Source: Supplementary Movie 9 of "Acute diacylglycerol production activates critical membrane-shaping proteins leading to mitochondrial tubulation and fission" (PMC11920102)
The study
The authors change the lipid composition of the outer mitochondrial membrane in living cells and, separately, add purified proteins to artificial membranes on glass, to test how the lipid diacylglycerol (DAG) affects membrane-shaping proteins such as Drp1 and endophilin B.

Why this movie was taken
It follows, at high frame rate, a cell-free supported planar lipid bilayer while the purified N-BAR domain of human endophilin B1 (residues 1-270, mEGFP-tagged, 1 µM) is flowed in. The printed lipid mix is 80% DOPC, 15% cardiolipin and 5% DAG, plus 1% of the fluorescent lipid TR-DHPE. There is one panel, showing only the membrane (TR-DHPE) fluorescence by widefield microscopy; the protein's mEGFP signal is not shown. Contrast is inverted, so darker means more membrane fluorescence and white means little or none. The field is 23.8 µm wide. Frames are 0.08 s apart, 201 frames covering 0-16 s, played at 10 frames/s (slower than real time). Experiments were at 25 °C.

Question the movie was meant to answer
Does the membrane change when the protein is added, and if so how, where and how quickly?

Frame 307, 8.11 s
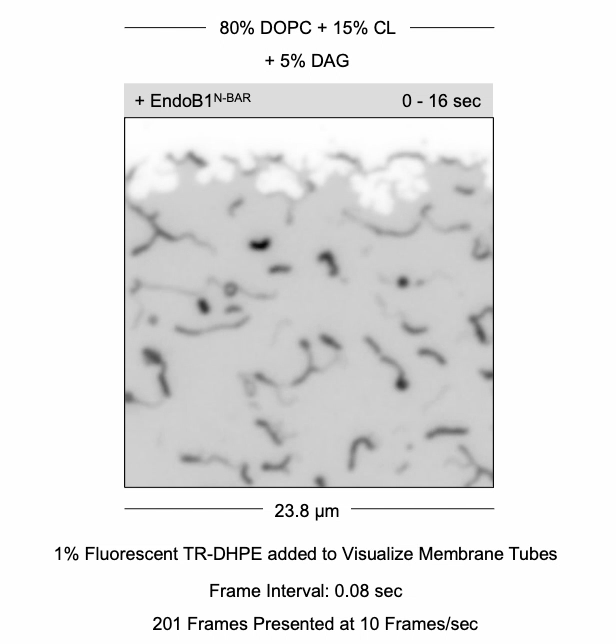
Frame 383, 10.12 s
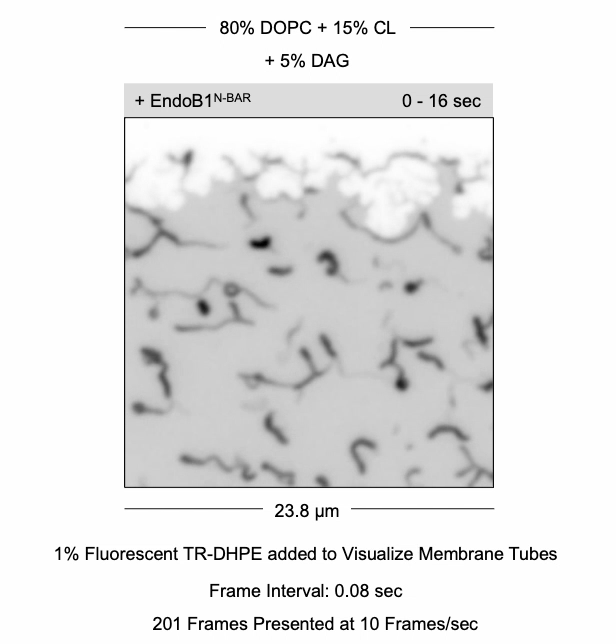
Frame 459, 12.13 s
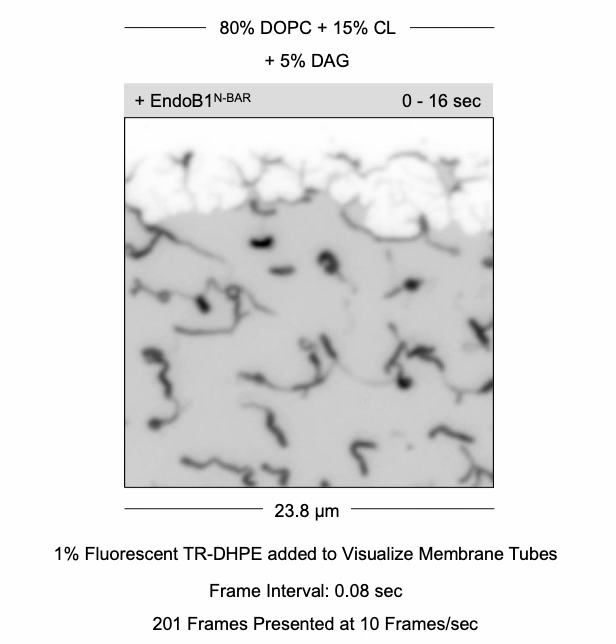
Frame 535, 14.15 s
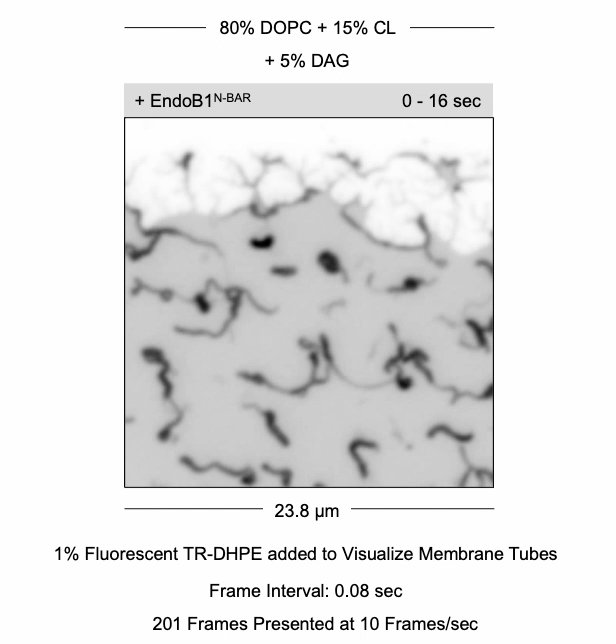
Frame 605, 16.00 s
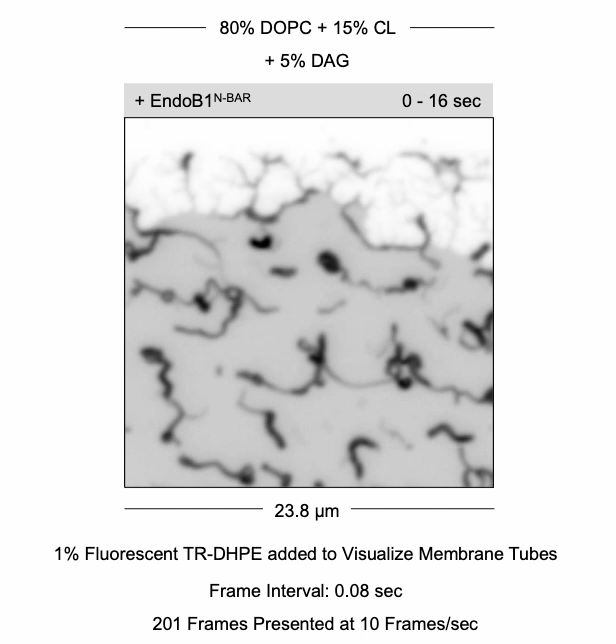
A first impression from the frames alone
The tear stalls as its front becomes lined by pre-existing tubes. Seen: the largest hole slows on meeting a long curved tube that existed before the hole arrived. The central hole fills the hook-shaped tube until that tube forms a U along the front. The remaining apex of sheet carries a lipid-rich tube segment, and the near-flank front comes to rest close to the branched tube. Fronts between tubes stay scalloped and move earlier, while tube-lined stretches are smoother and nearly still by 14-16 s. The notes treat pinning at single tubes. Inference: the whole retreat may stop because the sheet has acquired a tube border, which could hide the costly open edge, supply lipid locally, or carry a stiff N-BAR coat. This would give curvature proteins a tear-arresting role as well as a tear-causing one.

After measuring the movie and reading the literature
Membrane tear slows, but tubes are not shown responsible
A spreading gap in an artificial membrane slows clearly at one long membrane tube out of four places proposed and has almost stopped by 16 seconds, but stretches with no tube beside them stop at least as completely, so tubes are not shown to be what ends the tear.

The tests needed for a tear-arresting role either failed or cannot be run here. Fronts beside tubes were not reliably slower than fronts elsewhere (30% of shifted labellings gave as large a slowing), the final front is not lined beyond chance (8.6%), and this movie has no protein channel.

When the endophilin B1 N-BAR domain reaches the bilayer, the sheet sprouts tubes and its border tears back. Void growth peaks near 13 um2/s at 6-8 s and falls to 1.7 by 14-16 s. The first reader proposed that a border of tubes stops it.

Four sites were named. At one, the largest hole, the front slows clearly, from 0.70 to 0.17 and then 0.01 um/s, on reaching a tube that was there before it. That tube is no fixed wall: front and tube step together at 12.7 s. The apex is compatible. At the central hole the front had already slowed while the nearest tube was about 0.9 um away, and moved faster once lined. The near flank stops with a bare edge. So 1 of 4 is clear and 2 of 4 are against. In the last two seconds 60% of lined front was still, against 75-89% of the rest. The test detects a planted halving of speed but would miss a modest effect. Lined original rims breached less than bare ones in four of six time bins, mainly early, so weak protection remains possible.

Of three other bilayer movies opened, only Movie 11, which also contains Drp1 and GTP, has a retreating edge. Lined fronts moved less in 8 of 9 trusted intervals, without a randomised null. Yet lining rose from 12% to about 50% while sheet loss stayed steady. Tube-free edges there carry about 1.8 times the interior N-BAR signal without extra lipid signal, and Fig. 7c shows a faint protein line along a PI sheet edge. Edges that look unlined in lipid fluorescence may thus be coated, and coated edges still retreat.

The source text passages describe tubulation, not the tear, although Fig. 7f displays it. Scalloped ruptures with pins are known without protein, and annexins roll or fold sheets from free edges. What is left is one clear event of a front slowing at, and dragging, a protein-made tube. Cause and generality are untested. The global slowdown is seen; its cause is unknown.

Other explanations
(1) Tube border arrests the whole retreat (first reader). For: 68% final lining; largest-hole slowing; Movie 11 lined fronts moved less in 8 of 9 trusted intervals. Against: 2 of 4 named sites, unlined fronts stop as often, both nulls, and in Movie 11 the lined share of front rises from 12% to about 50% while sheet loss stays at 4.7-6.7 um2 per 10 decoded frames. About 0.08. (2) Lining is a by-product: tubes gather at a front that has already slowed. For: at the central hole slowing came before lining; lining rises mainly after 10 s. Against: the largest hole's tube was there first. About 0.5; compatible with the best explanation. (3) Protein on the open edge itself. For: in Movie 11 tube-free edge carries N-BAR-mEGFP at about 1.8x the interior (29 vs 16 at 0.30-0.45 um, frame 60; 1.5x at frame 150) without extra membrane signal (75 vs 81); Fig. 7c PI panel shows a faint edge line. Against: coated edges continue to retreat; Drp1 is present in Movie 11. As the cause of arrest about 0.1. (4) Uneven substrate adhesion: about 0.25, not testable here. (5) Segmentation or display artefact: about 0.03; kymographs show the stops without the segmentation.

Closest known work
Nearest opened: PMC5102442, ruptures in supported double bilayers with pinned regions. Same: scalloped fronts, lipid threads left at pins. Differs: no protein, and pins start ruptures there rather than stop them. PMC6037701 (opened): annexins roll or fold free-edged patches, holes become surrounded by folded edges, with a model of when rolling stops. Differs: annexin, no collision with existing tubes. PMC11799418 (opened): endophilin B1 binds curved bicelle edges and permeabilises cardiolipin liposomes; bears on edge affinity, not on arrest. PMC5576516 (abstract only): friction of BAR scaffolds on tubes. PMC13217610 (abstract only): tubular networks from supported membranes. Left as new: one clear event of a front slowing at, then dragging, an N-BAR-made tube; no paper in these searches reports it.

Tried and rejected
Original rim as a test of protection: at 3-8 s, 26-40% of columns still at risk were tube-lined. Breach within 1 s, lined against unlined: 3 s 0.00/0.11, 4 s 0.04/0.09, 5 s 0.18/0.14, 6 s 0.15/0.20, 7 s 0.33/0.42, 8 s 0.57/0.56. Lined rims breached less in 4 of 6 bins, mostly early, so weak protection is possible but lined rims do breach. Speed against distance: 8-10 s goes the predicted way (0.244 within 0.3 um, 0.446 beyond 2 um), as does 12-14 s weakly; 14-15.3 s goes the opposite way. These partly favour local drag and go against a flat 'no effect' reading. Protein exhaustion: tube mass does not plateau. Movie 11 measurement first failed on an array mismatch, redone after registration, r=0.93; its 120-130 interval jumps from 54.6 to 71.2 um2 on segmentation and is excluded; with it the count is 8 of 10, one equal. File frames repeat acquired frames (608 for 201), so speeds were taken over 0.8 s.

